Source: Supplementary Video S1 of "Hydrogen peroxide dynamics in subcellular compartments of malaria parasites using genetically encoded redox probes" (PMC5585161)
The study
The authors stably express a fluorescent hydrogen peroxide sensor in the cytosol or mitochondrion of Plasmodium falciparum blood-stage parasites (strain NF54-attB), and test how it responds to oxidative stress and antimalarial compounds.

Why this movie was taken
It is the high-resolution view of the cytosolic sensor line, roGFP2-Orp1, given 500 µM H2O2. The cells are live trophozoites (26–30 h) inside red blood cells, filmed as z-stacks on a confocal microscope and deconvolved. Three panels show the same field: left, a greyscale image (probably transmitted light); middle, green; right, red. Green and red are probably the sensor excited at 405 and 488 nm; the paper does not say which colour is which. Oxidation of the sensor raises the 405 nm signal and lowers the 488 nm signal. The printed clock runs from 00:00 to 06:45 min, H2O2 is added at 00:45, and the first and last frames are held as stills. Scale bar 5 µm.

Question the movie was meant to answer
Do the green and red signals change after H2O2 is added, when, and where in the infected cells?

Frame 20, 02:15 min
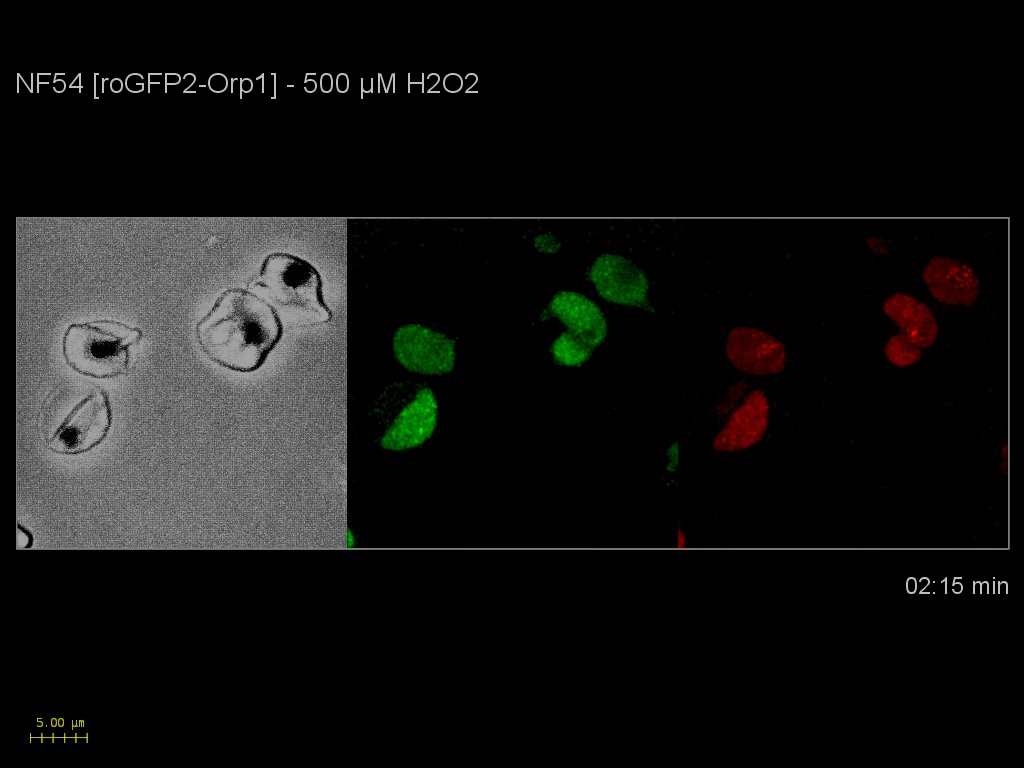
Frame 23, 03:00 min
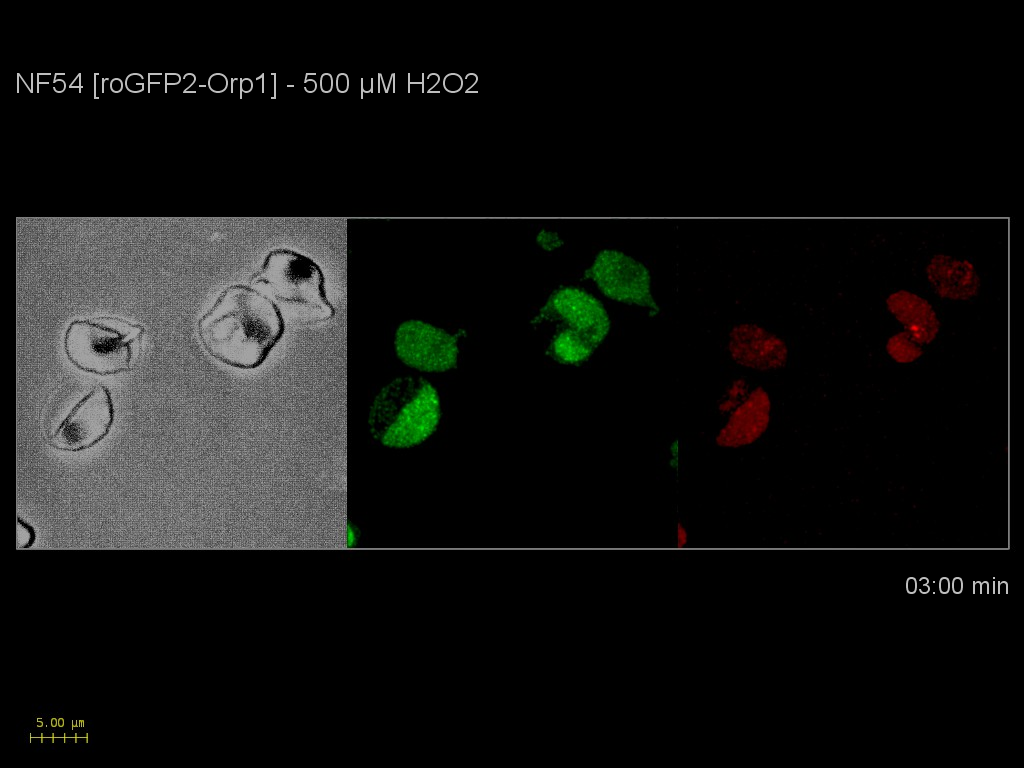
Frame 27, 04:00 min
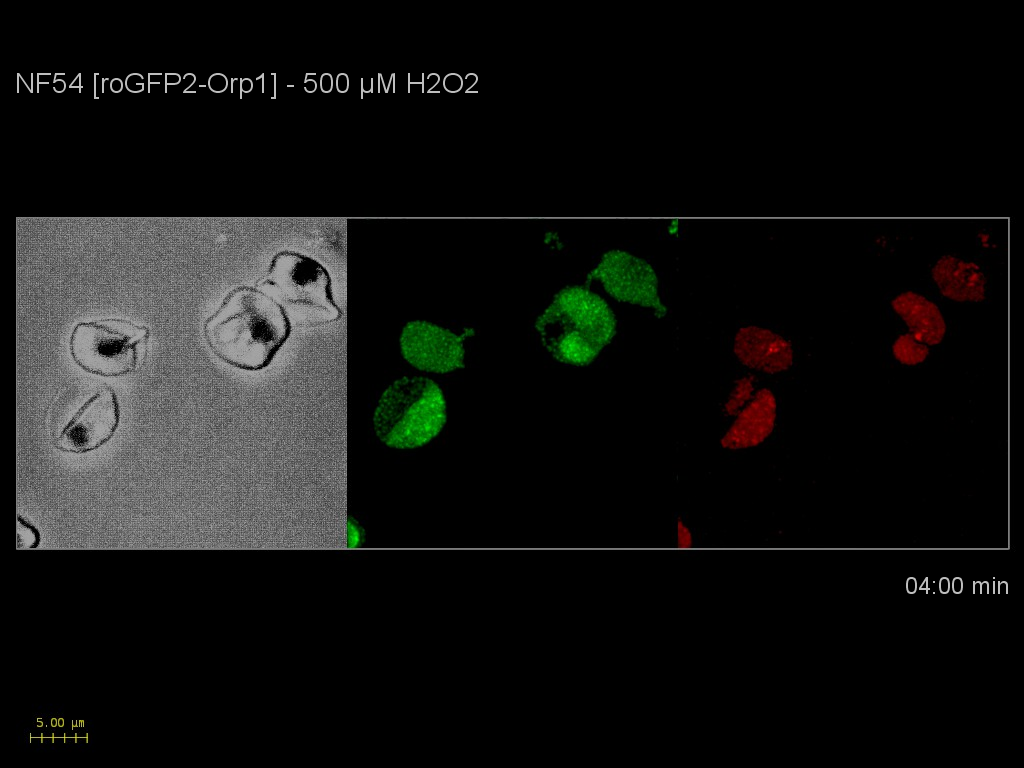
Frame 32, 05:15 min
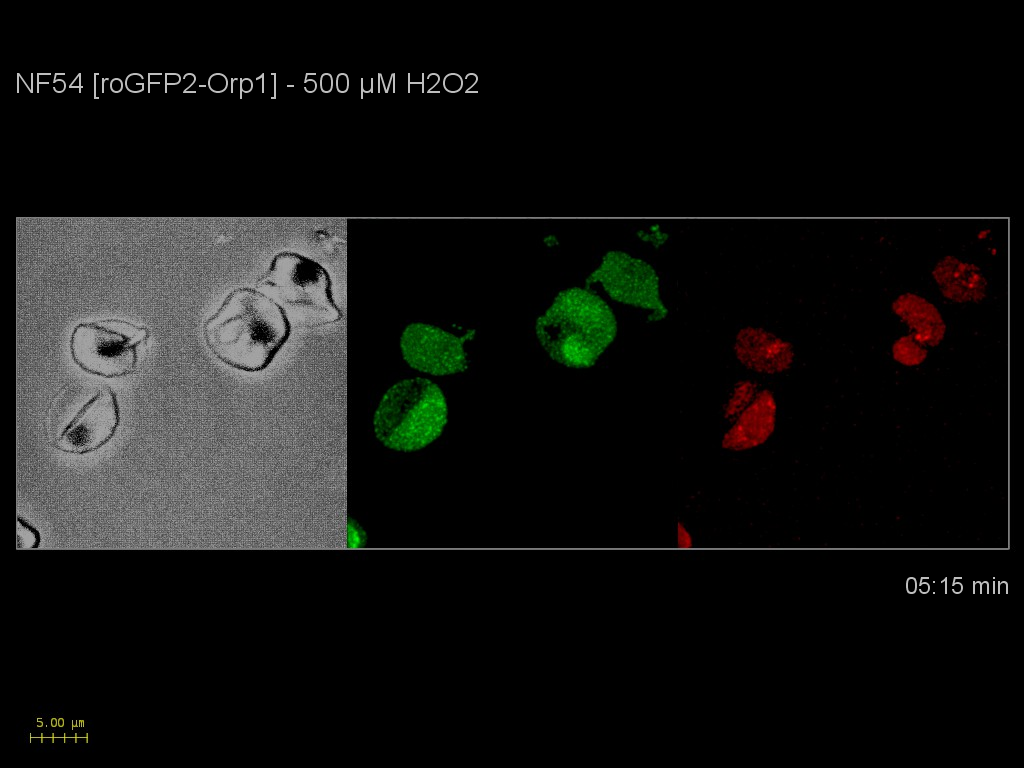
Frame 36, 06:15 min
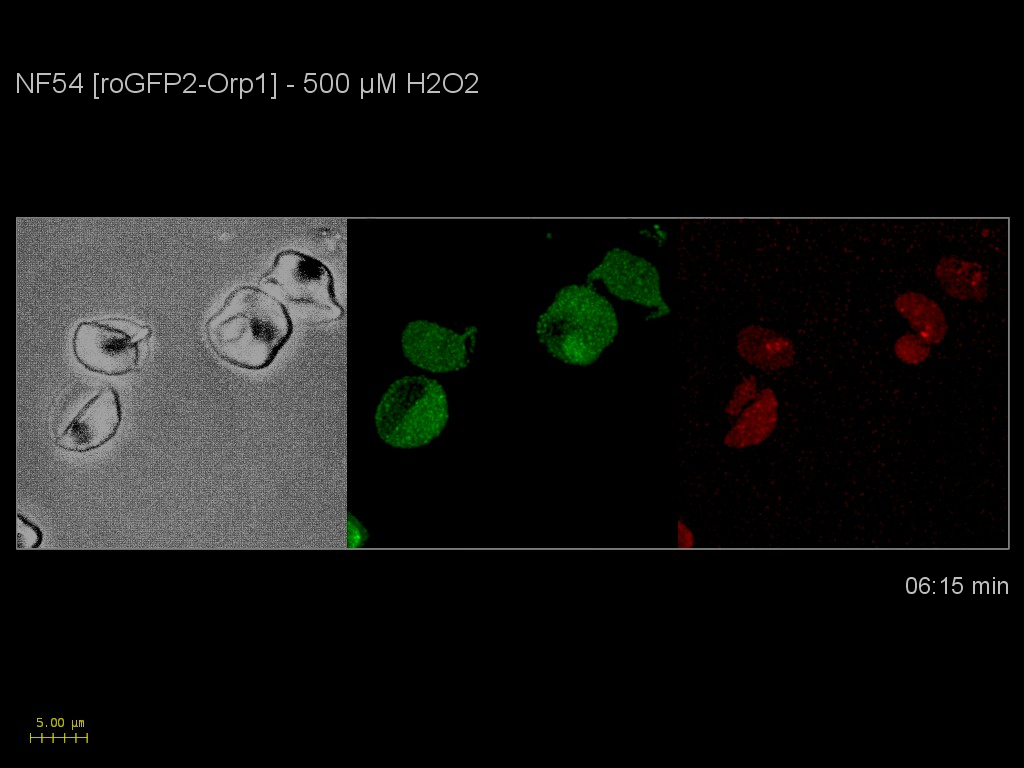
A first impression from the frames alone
Host red cells gain signal in one sensor channel for over four minutes without lysing. Frames: before peroxide the host cytoplasm is almost dark. Middle-panel signal appears there from about 02:00 and by 06:45 reaches about half of parasite brightness in two cells, while the right panel shows almost none and cell outlines persist. Known: host-cell roGFP2-Orp1 signal at 100 µM H2O2 and above is reported for a related line (PMC5378400). Inference: peroxide makes the parasite plasma membrane and vacuole membrane permeable to a protein while the red-cell membrane still holds it in. The strong bias to one channel is not simply explained by leaked sensor, so haem breakdown fluorescence or haemoglobin absorption may contribute.

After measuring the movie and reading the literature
Peroxide makes malaria host red cells glow
About a minute after peroxide is added, all four measured infected red cells begin to fill with green signal and keep brightening until the film ends without visibly bursting; the authors already reported this as their sensor leaking from the parasite, but several measurements here do not fit simple leakage well and no sensor-free control settles it.

No control in this movie can separate leaked sensor from light made by the red cell: there is no sensor-free line, untreated field or raw data, and the one mass-balance test that could be tried did not favour a simple leak. With that said, the observation is real. The sensor is confined to the parasites before peroxide at 00:45. Between 01:45 and 02:00, 4 of 4 measured host cells begin to gain green, rising almost linearly to 50-58 display units, while host red stays at 3-5% of the parasite's. The result survives a 9-pixel margin, and cell outlines persist. The first reader named mainly two cells; it is all four.

It is also already published. The source states that leakage into the erythrocyte becomes visible at 100 µM and above, cites this video, and describes fully oxidised sensor leaking into the host from 01:45. The group's earlier paper says the same for two sensors in another line. All five figures and the supplement were opened; none plots host signal.

The remaining question is whether leakage explains everything. For it, the half of the host nearer the parasite brightens first in 3 of 4 cells, by 45 s, and with 405 nm printed green in Figure 1, an oxidised sensor should look mostly green. The first reader's view that leakage does not simply explain the bias is therefore too strong, though not empty. A fully oxidised sensor, using the published 5.5-fold range, predicts host red of 7.0-9.9; 4 of 4 cells show 1.5-2.9, against a background of 1.2. Deconvolution may have removed dim red. Late host green does not follow parasite brightness (r = -0.02, n = 4), and parasites with more host space kept more red rather than less (r = 0.84, n = 4). The lower-left cell shows no near-to-far lag. Green loss is mixed: greatest in the lower-left parasite, as a leak predicts, but small in the two-lobed one. These are four cells with unknown display scaling and z-treatment, so they weaken the leak without refuting it.

Fluorescent haem products are the main rival, but their reported excitation peaks are 321 and 460 nm. The published autofluorescence control used untreated cells. Phototoxicity, reported for this line, is uncontrolled.

I put leaked sensor as main source at 60%, host-made signal at 25%, light damage at 10% and processing at 5%. Signal retained within the host outline is seen; the membranes that open, and why, are untested. The finding belongs to the source paper.

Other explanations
(1) Host-made 405-excited signal is dominant: about 25%. For: host level independent of parasite brightness, similar slopes and onset in 4 of 4, wrong-direction depletion, red below the full-oxidation prediction in 4 of 4. Peroxide plus haemoglobin does give fluorescent haem products. Against: their reported excitation peaks are 321 and 460 nm, not a good match; near-first rise in 3 of 4 cells. Found autofluorescence controls concern untreated red cells or the 430-450 nm band, so they do not exclude a peroxide-made 500-550 nm signal.
(2) Light damage, alone or with peroxide, drives the leak: about 10%. The authors report phototoxicity in this cytosolic line. Onset follows the peroxide label, but no untreated movie exists.
(3) Blur, gain or deconvolution makes the whole effect: about 5%. Against: survives a 9 px margin; the host/parasite ratio within a frame rises; a separate small object at the top falls from 31 to 1.3 in green meanwhile, though it may be moving out. The same processing may well explain part of the colour bias.
(4) Haemoglobin absorption as cause of the bias: unlikely (under 2%, within 3), as haemoglobin absorbs more near 405-415 than at 488 nm (established knowledge) and would weaken green.

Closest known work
Nearest: PMC5585161 itself (opened): same movie, same event, same time, same explanation; no host quantification. PMC5378400 (opened in passages): same leakage of roGFP2-Orp1 and HyPer-3 at 100 µM and above in 3D7; no host time course found in the passages read. PMC3857819 (opened in passages): hGrx1-roGFP2 with 1-50 mM H2O2; a search for 'leak' returned no leakage statement; untreated red-cell autofluorescence under 2%. PMC3937982 (opened in passages): fluorescent haem products from peroxide and haemoglobin, excitation 321 and 460 nm. PMC3594203 (opened in passages): peroxide lowers ATP and pH control, food vacuole stays intact. PMC10072447 (abstract only): cation influx reduces membrane integrity; no peroxide. Left as new: only the per-cell numbers (3 of 4 near-first, 4 of 4 too little red, host level unrelated to parasite brightness), which question but do not replace the published explanation.

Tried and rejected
Mask blur: rejected. Red panel blind to host: partly rejected, since a red patch inside the lower-left host outline shows R 20-28 with G about 1 before peroxide; smooth dim red under about 10 could still be clipped, with only 17 parasite pixels at G 20-35 (R 9.7) as a check. Total green rose 1.3-1.5-fold in three cells and stayed about 1.0 in the left cell: not used as proof, as scaling is unknown and oxidation brightens 405. Depletion: mixed in green, wrong direction in red, no positive control. My first reading of a near-parasite front in two cells is corrected to 3 of 4 after normalising each half to its end level. My first statement that host green was below 1 in three cells is unchanged in substance. Literature: no paper found testing peroxide on a sensor-free infected line; searches were limited to titles and abstracts.

